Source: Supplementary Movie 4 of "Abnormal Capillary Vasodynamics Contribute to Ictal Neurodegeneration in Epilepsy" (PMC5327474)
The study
The authors image small blood vessels in the hippocampus and cortex of living mice, normal or epileptic (Kv1.1 knockout or kainic acid treated), and examine capillary flow, mural cells on the vessel wall, and nearby cell death.

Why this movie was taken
Two-photon microscopy gives finer resolution than their fiber-optic probe but was used only in cortex. This is parietal cortex of a living mouse, described as wild type; mice in these experiments were anesthetised and imaged before and after kainic acid. The caption does not say whether kainic acid had been given here. Green is 2MD fluorescein dextran in the blood serum, so it shows the perfused vessel interior; red is injected 10 kD dye labelling mural cells. Single panel, from volumes 60 µm deep; how depth is displayed is not stated. The printed clock runs from 0.00 to 9.45 Min (decimal minutes or minutes and seconds is unclear). No scale bar is visible in the first or last frame. A white arrow is an author annotation.

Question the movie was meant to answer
Does the green signal in individual capillaries change over time, and if so, where in relation to the red label?

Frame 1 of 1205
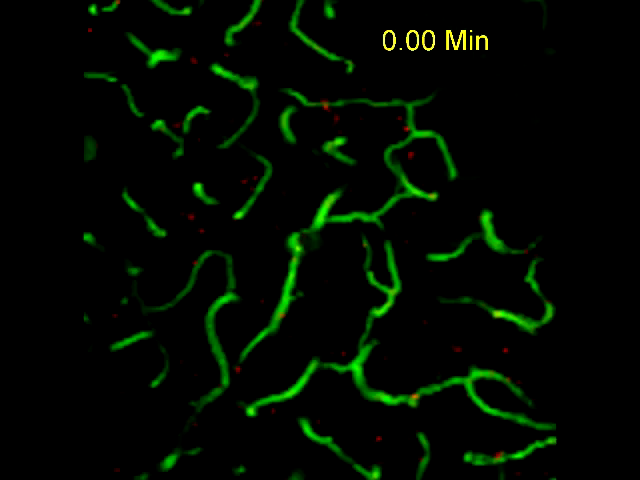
This capillary network in parietal cortex carries red cells and plasma close to every neuron, so the supply to each patch of tissue depends on individual thin branches staying open. Endothelial cells form each tube, and mural cells (pericytes on capillaries, smooth muscle on arterioles) sit on its outer wall. In other work, mural cells can contract and narrow the lumen, and because red cells must deform to pass through a capillary, even a small narrowing can stall flow. The experiment asks whether single capillaries lose or regain their plasma signal, and whether they do so beside mural cells.

At the start most visible segments are perfused: the 2 MD dextran, too large to cross an intact wall readily, fills continuous, branching lumens with no obvious leak. Calibre and brightness already vary, with some connecting branches thin and dim, which could mean narrow lumens or segments partly outside the imaged depth. Many blunt ends are probably vessels leaving the 60 µm volume, so they cannot be called blockages yet. Mural-cell label appears as small spots, several on vessel walls and near branch points, others with no filled vessel beside them. Those may mark unfilled or out-of-volume vessels, or nonspecific uptake. One frame shows filling, not flow speed.

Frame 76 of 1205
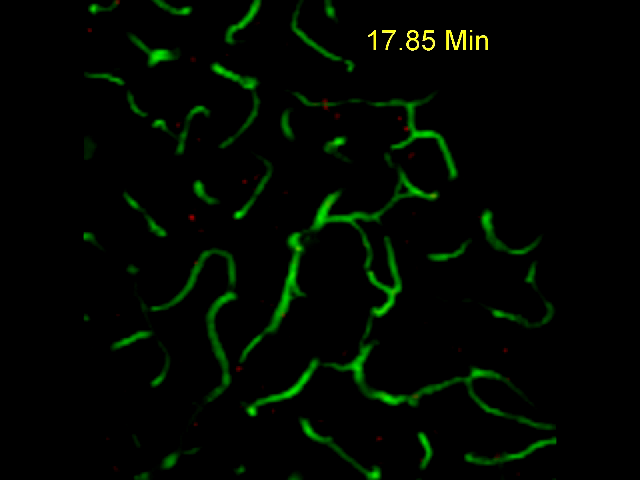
Most capillaries kept a continuous plasma column through the 17.85 minutes (values like 15.75 show the clock reads decimal minutes), while a few thin branches gained or lost filling from one time point to the next. The branch below the central vessel joined its parent by 1.05 min, and the arched capillary's dextran signal nearly doubled by about 4 min. The thin lower connecting branch was interrupted from 5.25 to 7.35 and continuous by 8.40, and the loop below the upper branch point was gapped at 10.50 and 11.55. Blood cells filling a narrow lumen, a short contraction or movement out of the sampled depth could each do this.

The last step was different. Between 16.80 and 17.85 min dextran signal fell by about 15% over the network, and by 40% or more in the arch and the hooked vessel, with little change in their width. The loop gapped again, while one arm of a curved capillary gained signal. Mural-cell label roughly halved, on and off vessels. Simultaneous gains and losses in both dyes suggest the tissue shifted in depth, so constriction or stalling is not established.

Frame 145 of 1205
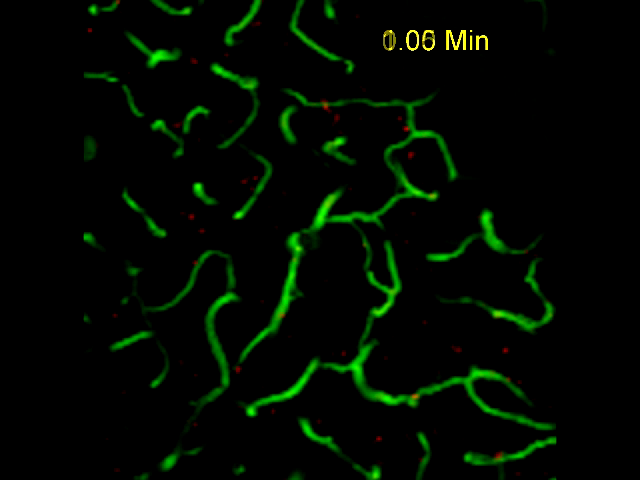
The capillaries probably did not recover from the late fading: the clock drops from 17.85 to 3.15 min, runs to 17.85 again, then returns to about zero, so this is most likely the same recording replayed. The fuller lumens now visible would then precede the fading.

Over the timed stretch most vessels stay perfused, with changes confined to thin branches. The lower connecting branch is broken from 5.25 to 7.35 min and continuous by 8.40. The upper loop is filled at 5.25 and 8.40, gapped at 10.50 and 11.55 and filled again by 13.65. A stalled, plasma-poor segment could reopen like this, but a small depth shift could also make it.

Near clock zero, the branch descending from the central vessel is thin beside a mural-cell spot, a plausible site of pericyte narrowing. The arch is also dim then, while the hooked vessel's tail is at its brightest, so a change of sampled depth remains possible, and constriction is unproven.

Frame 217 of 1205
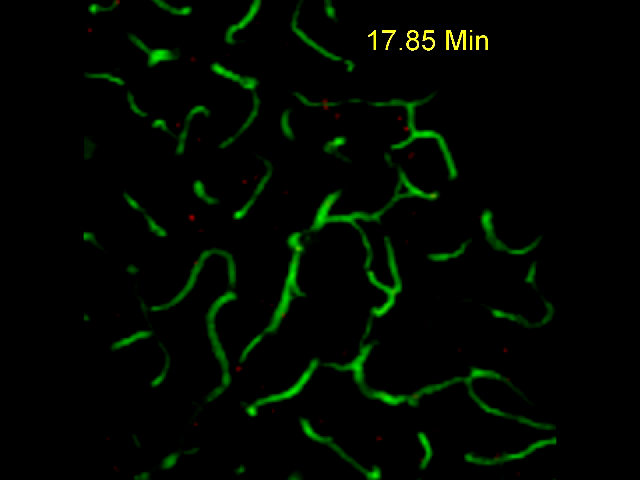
The network goes through the same sequence again, ending at 17.85 min with the same hooked vessel faded and the same loop gapped, which confirms a replay of one recording rather than a repeating vascular rhythm.

The clearest single-capillary event is in the lower connecting branch: its plasma column is continuous at 3.15 min, broken from 5.25 to 7.35 and rejoined by 8.40, while thicker neighbouring lumens barely change. The break is not fixed. It lies mid-branch, then near the upper end, and at 7.35 a short plasma segment is left with weak filling at both ends. A moving break suits blood cells displacing plasma better than one clamped point. Mural-cell label sits on the lumen just above the upper break and stays steady, so the cause is unresolved.

The late fading looks different. Dextran drops in many vessels and rises in a few, and mural-cell label dims on and off vessels within one time point. Mural cells do not vanish that fast, so a depth shift remains likeliest. The candidate narrowed branch below the central vessel now looks fuller, with its adjacent label much fainter; relaxation or the same shift could explain this.

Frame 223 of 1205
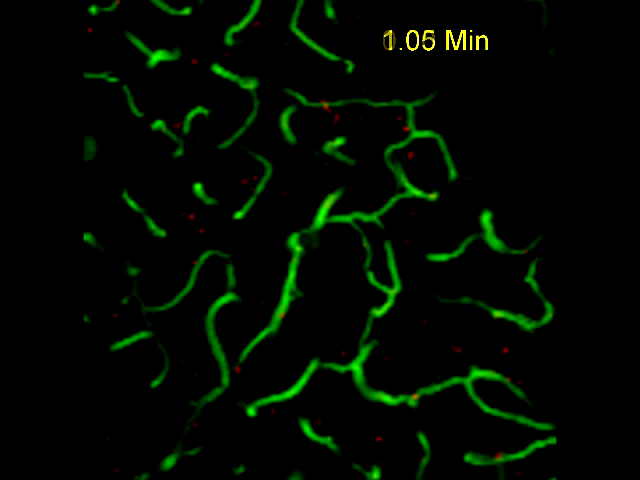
The capillaries did not suddenly reperfuse: the clock has returned from 17.85 to about 1.05 min as the recording restarts, so the fuller network now visible is the earlier state. Read in true time order, the hooked capillary begins filled, with a thin tail, and ends faint along much of its length. The upper loop and the side branch joining the nearby curved vessel begin continuous and end interrupted. Other segments go the opposite way: the far shoulder of the arched capillary and one arm of the curved vessel start weaker and end fuller, although the arch's near limb is about as dim at the end as at the start.

Mural-cell label does not predict these differences consistently. It lies on the hooked vessel while that lumen is full, yet also beside the curved vessel's arm while that arm is thin, and both spots are dim or absent at the end. Lumen and wall label fading together on the hooked vessel fits tissue moving out of the sampled depth better than pericyte constriction, though a real local loss of plasma filling in the loop remains possible.

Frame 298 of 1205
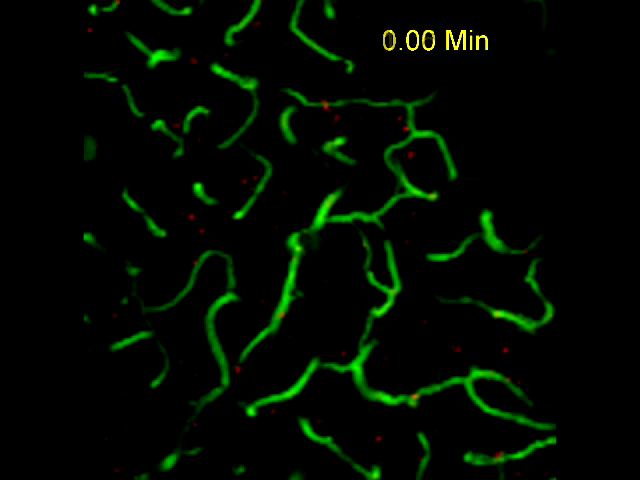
The capillaries again replay the same recording, but this pass separates early changes from the late fading. At 0.00 min the arched capillary is dim but continuous; at 1.05 it has a short gap on its far shoulder, and by about 4 min it is nearly full and stays bright to 16.80. The lowest thin diagonal vessel is joined at 0.00, gapped through its middle at 1.05 and rejoined by 2.10. Single plasma-poor stretches like these could be blood cells lodged in narrow lumens, later cleared. The arch's mural-cell spot sits on its other limb, so constriction at the gap is unsupported.

The branch below the central vessel is detached at 0.00, thinly joined at 1.05 beside its mural-cell spot, then fuller as that spot fades, still the best candidate for narrowing and relaxation. However, label falls by nearly half over the whole network in the same three minutes, so its fading is not special to this cell. A faint vessel by the arch also fades as the arch fills, and at 10.50 the loop gaps while a tail appears below a curved capillary, so depth drift probably contributes.

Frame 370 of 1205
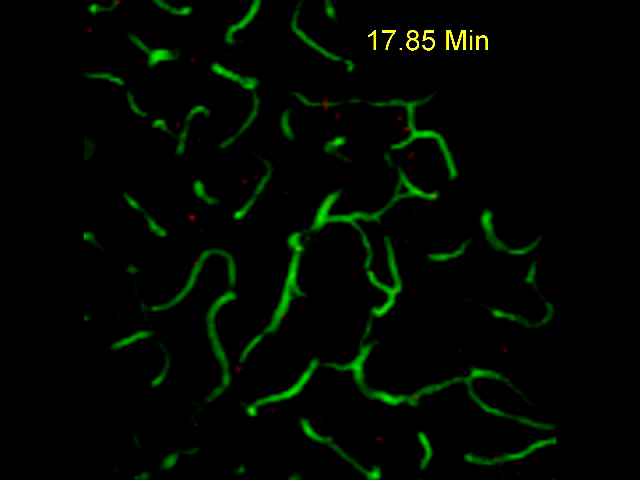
The capillaries add no new event, because this is another replay of the same recording. From 3.15 to 14.70 min most keep steady plasma columns, apart from the loop's brief gap and the connecting branch's interruption, and the widespread fading falls in the last step, between 16.80 and 17.85.

That fading is uneven: the arch, the hooked vessel and the forked vessel's upper arm lose 40% or more of their signal, the forked vessel's lower arm loses little, and the central vessel stays filled. This argues against dextran simply leaving the circulation. The hook-shaped capillary in the upper network gains a lower limb by 16.80, as its link with a neighbour weakens at the end, and off-vessel mural-cell label dims too, so tissue tilting or moving in depth is still likeliest.

The long upper capillary is harder to dismiss. Its lumen breaks up at 17.85 while a mural-cell spot persists on its wall. Constriction or lodged blood cells could do this, but the gaps lie further along from the spot, not at it, so the cause is unproven.

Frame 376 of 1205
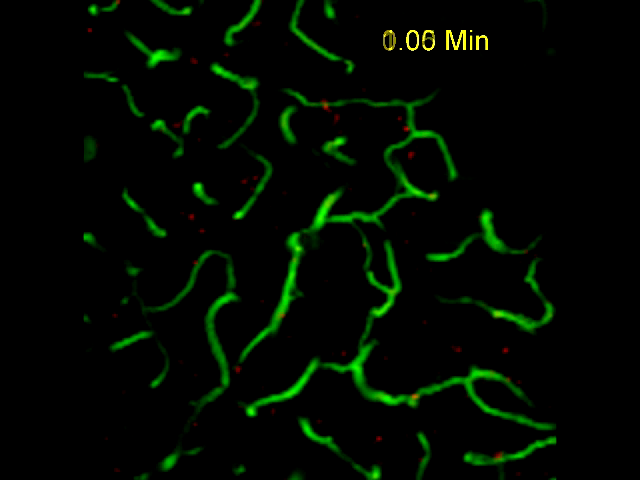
The capillaries have not refilled: the clock passes from 17.85 min to overlapping 0.00 and 1.05 digits, so the recording has restarted and this image blends its first two time points. Intermediate lumen widths here should not be read as a physiological state.

Set against the ending, the early network has the hooked vessel, upper loop and long upper capillary filled continuously. The branch below the central vessel and the arch's far limb are thinner than at the end. The long upper capillary keeps its mural-cell spot in both states, so the label's presence alone does not predict whether plasma fills that lumen.

Mural-cell label is mostly stronger early, including off vessels, but one isolated spot left of the network is brighter at the end. Uniform dye bleaching would not do that. With lumens both gained and lost, a depth shift still fits best, while local constriction remains possible in the thin branch.

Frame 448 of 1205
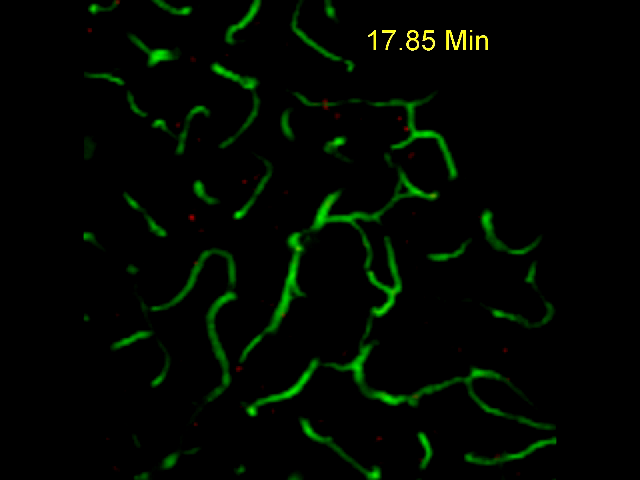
The network again replays the same recording, ending at 17.85 min with no new event, but this pass shows the hooked capillary's loss came mainly in one late step. Its thin tail dims a little in the first two minutes and then wavers without disappearing up to 16.80 min, and the bend loses only a modest part of its signal. By 17.85 the tail is almost gone and the bend's signal has fallen by more than half, yet the bend's width hardly changes. A constricting pericyte should narrow the lumen rather than dim it at the same width, so loss of plasma dye or exit from the sampled depth fits better.

Two nearby vessels favour the shift. The neighbouring curved capillary loses its side-branch link as its opposite arm gains signal. On the long lower vessel, a mural-cell spot fades strongly by the end, although the lumen beside it stays filled, so label loss need not reflect a change in calibre.

The lower connecting branch's brief break from 5.25 to 7.35, with thick neighbours steady and no mural-cell label at the gap itself, remains the best candidate for a local interruption of plasma.

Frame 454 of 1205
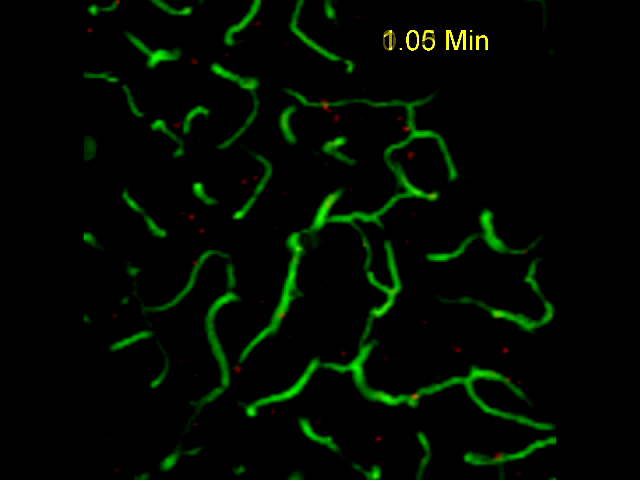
The capillaries have not reperfused; the clock has passed 17.85 min and restarted, and its overlapping digits show the first two time points blended. Compared with the ending, the early network is fuller in the hooked vessel, the upper loop and the forked vessel's upper arm, but thinner in the curved vessel's outer arm and the branch below the central vessel.

Mural-cell label marks both kinds of site. It sits beside the two thin lumens, as contraction would predict, but also beside the wider forked arm, and it is weak or absent at all three by the end. Label presence therefore does not tell us which way a lumen will change.

Several differences fall at tapering free ends, such as the hooked vessel's tail and the forked arm's tip, where a capillary probably slopes out of the volume and a small depth shift would lengthen or shorten it. The loop gap lies mid-vessel, so local plasma loss remains possible there.

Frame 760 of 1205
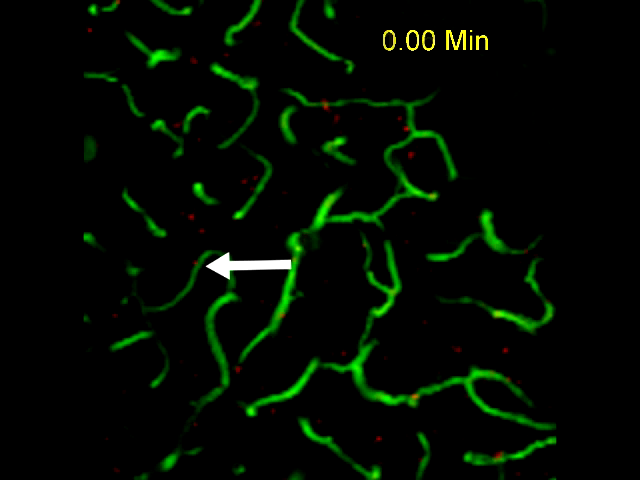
The authors first mark the hook-shaped capillary in the upper network, where plasma comes to bridge a gap. A short plasma-filled stub lies beyond the hook's lower limb, with a mural-cell spot close by. Limb and stub are separate until about 14.70 min, begin to connect by 15.75 and are joined at 16.80 and 17.85. A thin link from the neighbouring capillary to the same stub is strongest in the first three minutes and weak at the end. The spot fades to about half but stays, so local relaxation or rerouted inflow is possible. Slow depth drift could also exchange one branch for another. This joining starts before the general fading at 17.85.

With the recording back at 0.00, the authors mark the arch, close to the mural-cell spot on its near limb. They probably see this as another place where a pericyte-associated lumen changes. Its plasma column is dim now and brightened over about 4 min in earlier passes. If the pericyte were clamping the lumen, the narrowest point should lie at the spot, but the limb is weakly filled well beyond it. Low filling from a restriction elsewhere, or a vessel partly outside the sampled depth, would look similar.

The branch below the central vessel also starts detached, while the lowest thin vessel starts continuous, so single thin branches differ while larger neighbours look unchanged.

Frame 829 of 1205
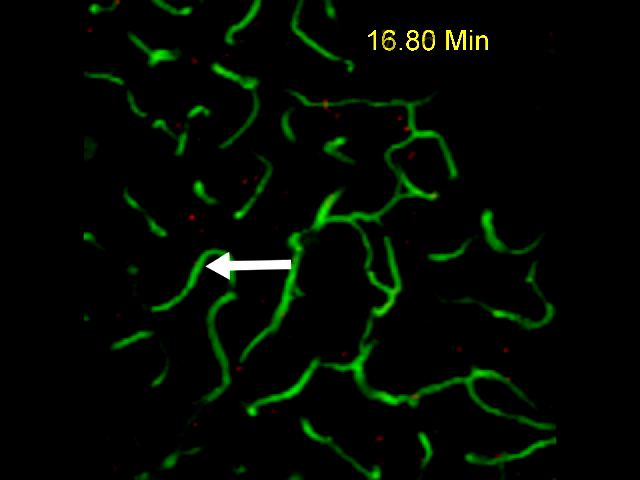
The marked arch capillary gains plasma signal early and then holds it: it is dim at 0.00 min, much brighter by 3.15, close to full by 6.30, and still rising slightly at 16.80. Its brightness about doubles while its width grows by only about a fifth, so it gained dye more than it opened. The mural-cell spot keeps its place on the near limb, and the brightening lumen comes to border and overlap it, so the change happens without the label leaving. Relaxation of a mural cell that stays on the wall could contribute, as could better filling from upstream. The brightening runs well beyond the spot, but in other work pericyte processes extend along capillaries, so that alone does not exclude pericyte control.

Thick neighbours barely change early on, which favours a local event. However, the faint vessel joining the arch's lower end fades as the arch fills, which could be flow redistribution or a slight depth shift.

The tail below the curved capillary appears around 9.45 to 11.55 and is gone by 16.80. The small hook-shaped capillary gains its lower limb between 15.75 and 16.80, as expected from a depth shift, while the arch stays full.

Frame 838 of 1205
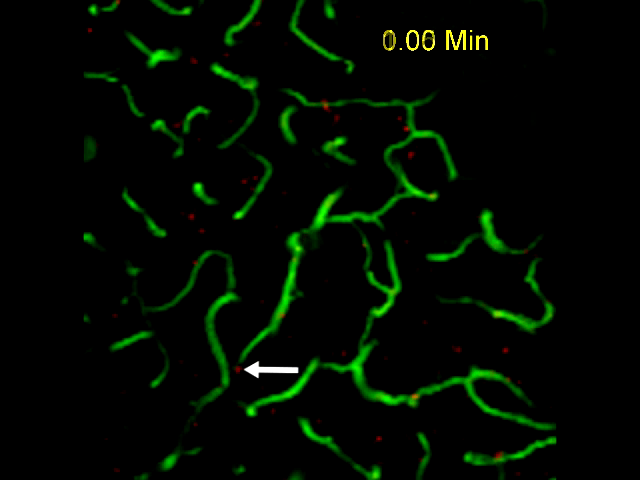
The capillaries did not reperfuse here: the clock reached 17.85 min and restarted, and the current image blends the first two time points. What is new is a third site marked by the authors, a mural-cell spot just beyond the tapering lower end of the long vessel beside the arch. That lumen stops short of the spot at 16.80 and 17.85 min. At the start a faint wisp of plasma runs beside the spot, toward the adjacent S-shaped vessel, which stays filled.

The authors probably suspect a connection between the two vessels that opens and closes at a pericyte. A capillary at the edge of the sampled volume would look the same, so the test is whether plasma crosses this gap while the spot stays in place.

At 17.85 the arch remains continuous but has lost about 40% of its signal since 16.80, back to near its 1.05 min level, at almost unchanged width. The faint vessel at its lower end reappears in the same step. This undoes the early exchange between the two, as a return to the earlier sampled depth would, though a reversed flow distribution could also do it.

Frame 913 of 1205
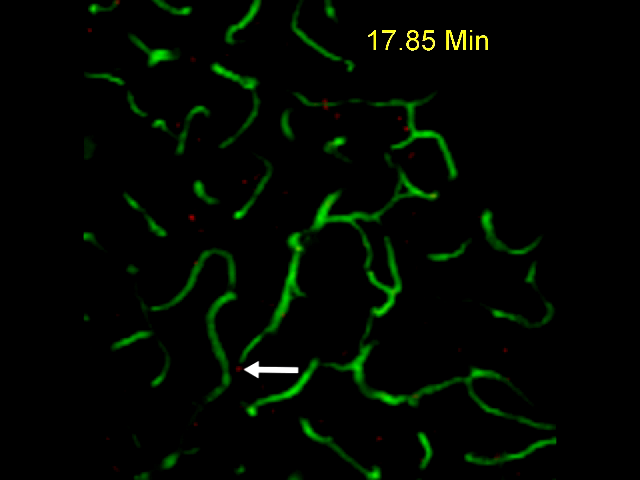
The capillary at the marked mural cell fills and empties. From 1.05 to 3.15 min a faint plasma bridge runs from the long vessel's tapered end, past the edge of the spot, to the S-shaped vessel. It fails by about 5, is absent from 6.30 to 8.40, is back by 9.45, wavers, is strongest at 13.65, and no longer crosses from 14.70 onward. The spot keeps its place and the S-shaped trunk stays filled, so a real link changes its filling, or its place in the sampled depth, beside a persistent mural cell. The tapered end also dims by about a fifth at 7.35 and 8.40 with little narrowing, then recovers. Contraction, blood cells displacing plasma or small depth movements could do this, and the label does not change in step with the gaps.

The lower connecting branch is broken from 5.25 to 7.35, overlapping the bridge's first absence, so a brief shared fall in filling or a shared movement is possible.

By 17.85 the long vessel's lumen also pinches where its thick part meets the tapered end, with faint mural-cell label a little above, and the S-shaped vessel's thin tail is almost lost. Local narrowing could do both, but the hooked vessel, the forked vessel's upper arm and off-vessel label fade then too.

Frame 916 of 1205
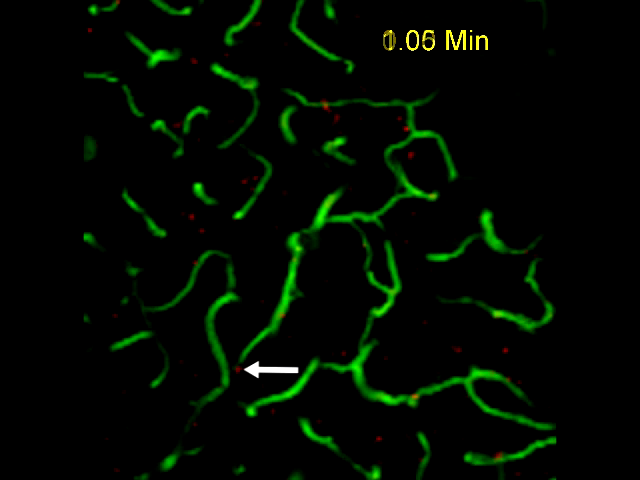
The capillaries did not reperfuse: the clock passed 17.85 min and restarted, and the overlapping digits show the first two time points blended. Compared with this early state, the S-shaped vessel has lost a stretch of plasma signal by the end. Its thin tail runs down almost to the small vessel below at the start, but is only a short stub plus a faint trace at 17.85, while its trunk stays filled.

A faint mural-cell spot lies beside the lost stretch in both states, so a pericyte narrowing this thin link is possible. A sloping tail leaving the sampled depth would look the same.

At the authors' marked spot, the early state has faint plasma alongside the mural cell, reaching toward the S-shaped vessel, and the late state has none, although the spot itself has not moved. The long vessel's late pinch is absent early, making it a true change. Meanwhile the lowest diagonal vessel is weaker in its middle early and continuous at the end, so losses are not universal, which still favours depth shift over a general fall in perfusion.

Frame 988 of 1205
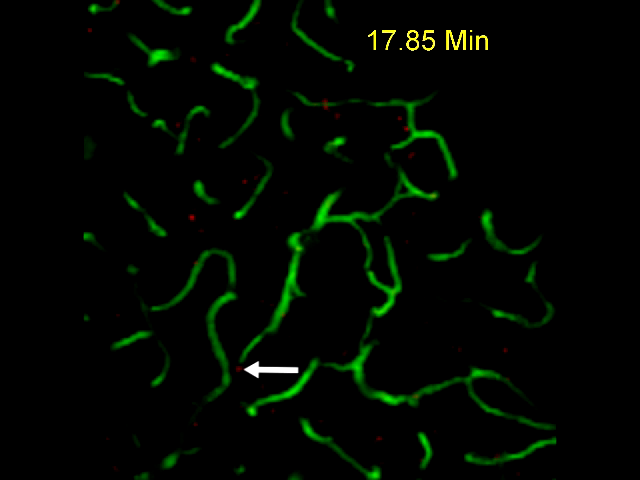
The capillaries add no new event, because this is the same recording replayed from its start to 17.85 min. At the authors' marked site, the plasma bridge beside the mural-cell spot again comes and goes: it is faint early, absent around 6 to 8 min, back at 9.45 and 13.65, and gone from 14.70, while the spot holds its place. The S-shaped vessel's trunk stays filled while its thin tail shrinks to a stub, but the tail is at its brightest at 13.65, together with the bridge. Two thin segments peaking together could share a brief rise in filling, or a brief better fit to the sampled depth.

The hooked vessel's tail also wavers. It brightens slightly near 7.35, is weak around 10.50 to 11.55, recovers by about 14.70 and is almost gone by 17.85, when the bend dims sharply. Such wavering fits a thin segment at the edge of the sampled depth, or intermittent plasma filling, better than a pericyte steadily tightening.

The isolated mural-cell spot left of the network is already bright by about 15 min, so some depth drift probably preceded the final shift.

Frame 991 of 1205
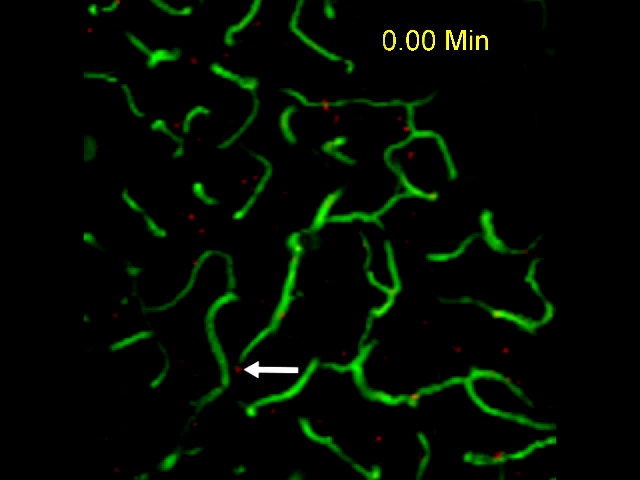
The capillaries did not reperfuse here: the recording has restarted from 17.85 to 0.00 min, this time without blending, so the starting state can be read cleanly. At true time zero, the branch below the central vessel is separated from its parent, and the curved vessel's outer arm is thin. Mural-cell label sits close to the branch's upper end and directly on the arm. By the end both lumens are fuller, the branch's spot is much fainter and the arm's is gone.

Narrowing at a mural cell that later relaxes would fit, but relaxation should not remove the cell's label. At the small stub on the long lower vessel, the label also fades strongly while the lumen changes less, so label loss is probably independent of calibre, through depth shift or dye loss.

At the authors' arrow, the mural-cell spot stays put. At 0.00 a wisp of plasma lies beside it without completing the bridge to the S-shaped vessel, and at 17.85 there is none. These two moments alone hide the bridge's openings in between.

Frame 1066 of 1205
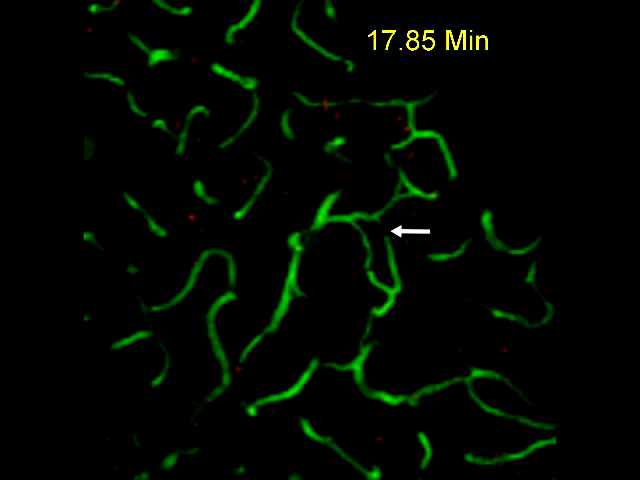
The authors now mark a fourth site, the gap between the short stub of the central vessel's side branch and the upper end of the capillary just below it. Both ends are filled with plasma, so they may be two halves of one capillary, interrupted by narrowing or lodged blood cells. From 0.00 to 17.85 min, dextran never bridges the gap. The lower end reaches slightly higher late on, but the stub shortens, so no reopening is shown. No clear mural-cell spot sits in the gap, only faint label nearby, so contraction there lacks support. A link lying outside the sampled depth would look the same.

The neighbouring branch does change: it is detached at 0.00, joined by a thin lumen at 1.05 and fuller by 6.30, then stays open. The mural-cell label near its upper end fades as it fills, so early relaxation or better inflow remains plausible beside a small depth change. At the previously marked spot, label persists while the plasma bridge beside it again appears in the first minutes, is lost around 6 to 8 min and is back by 9.45.

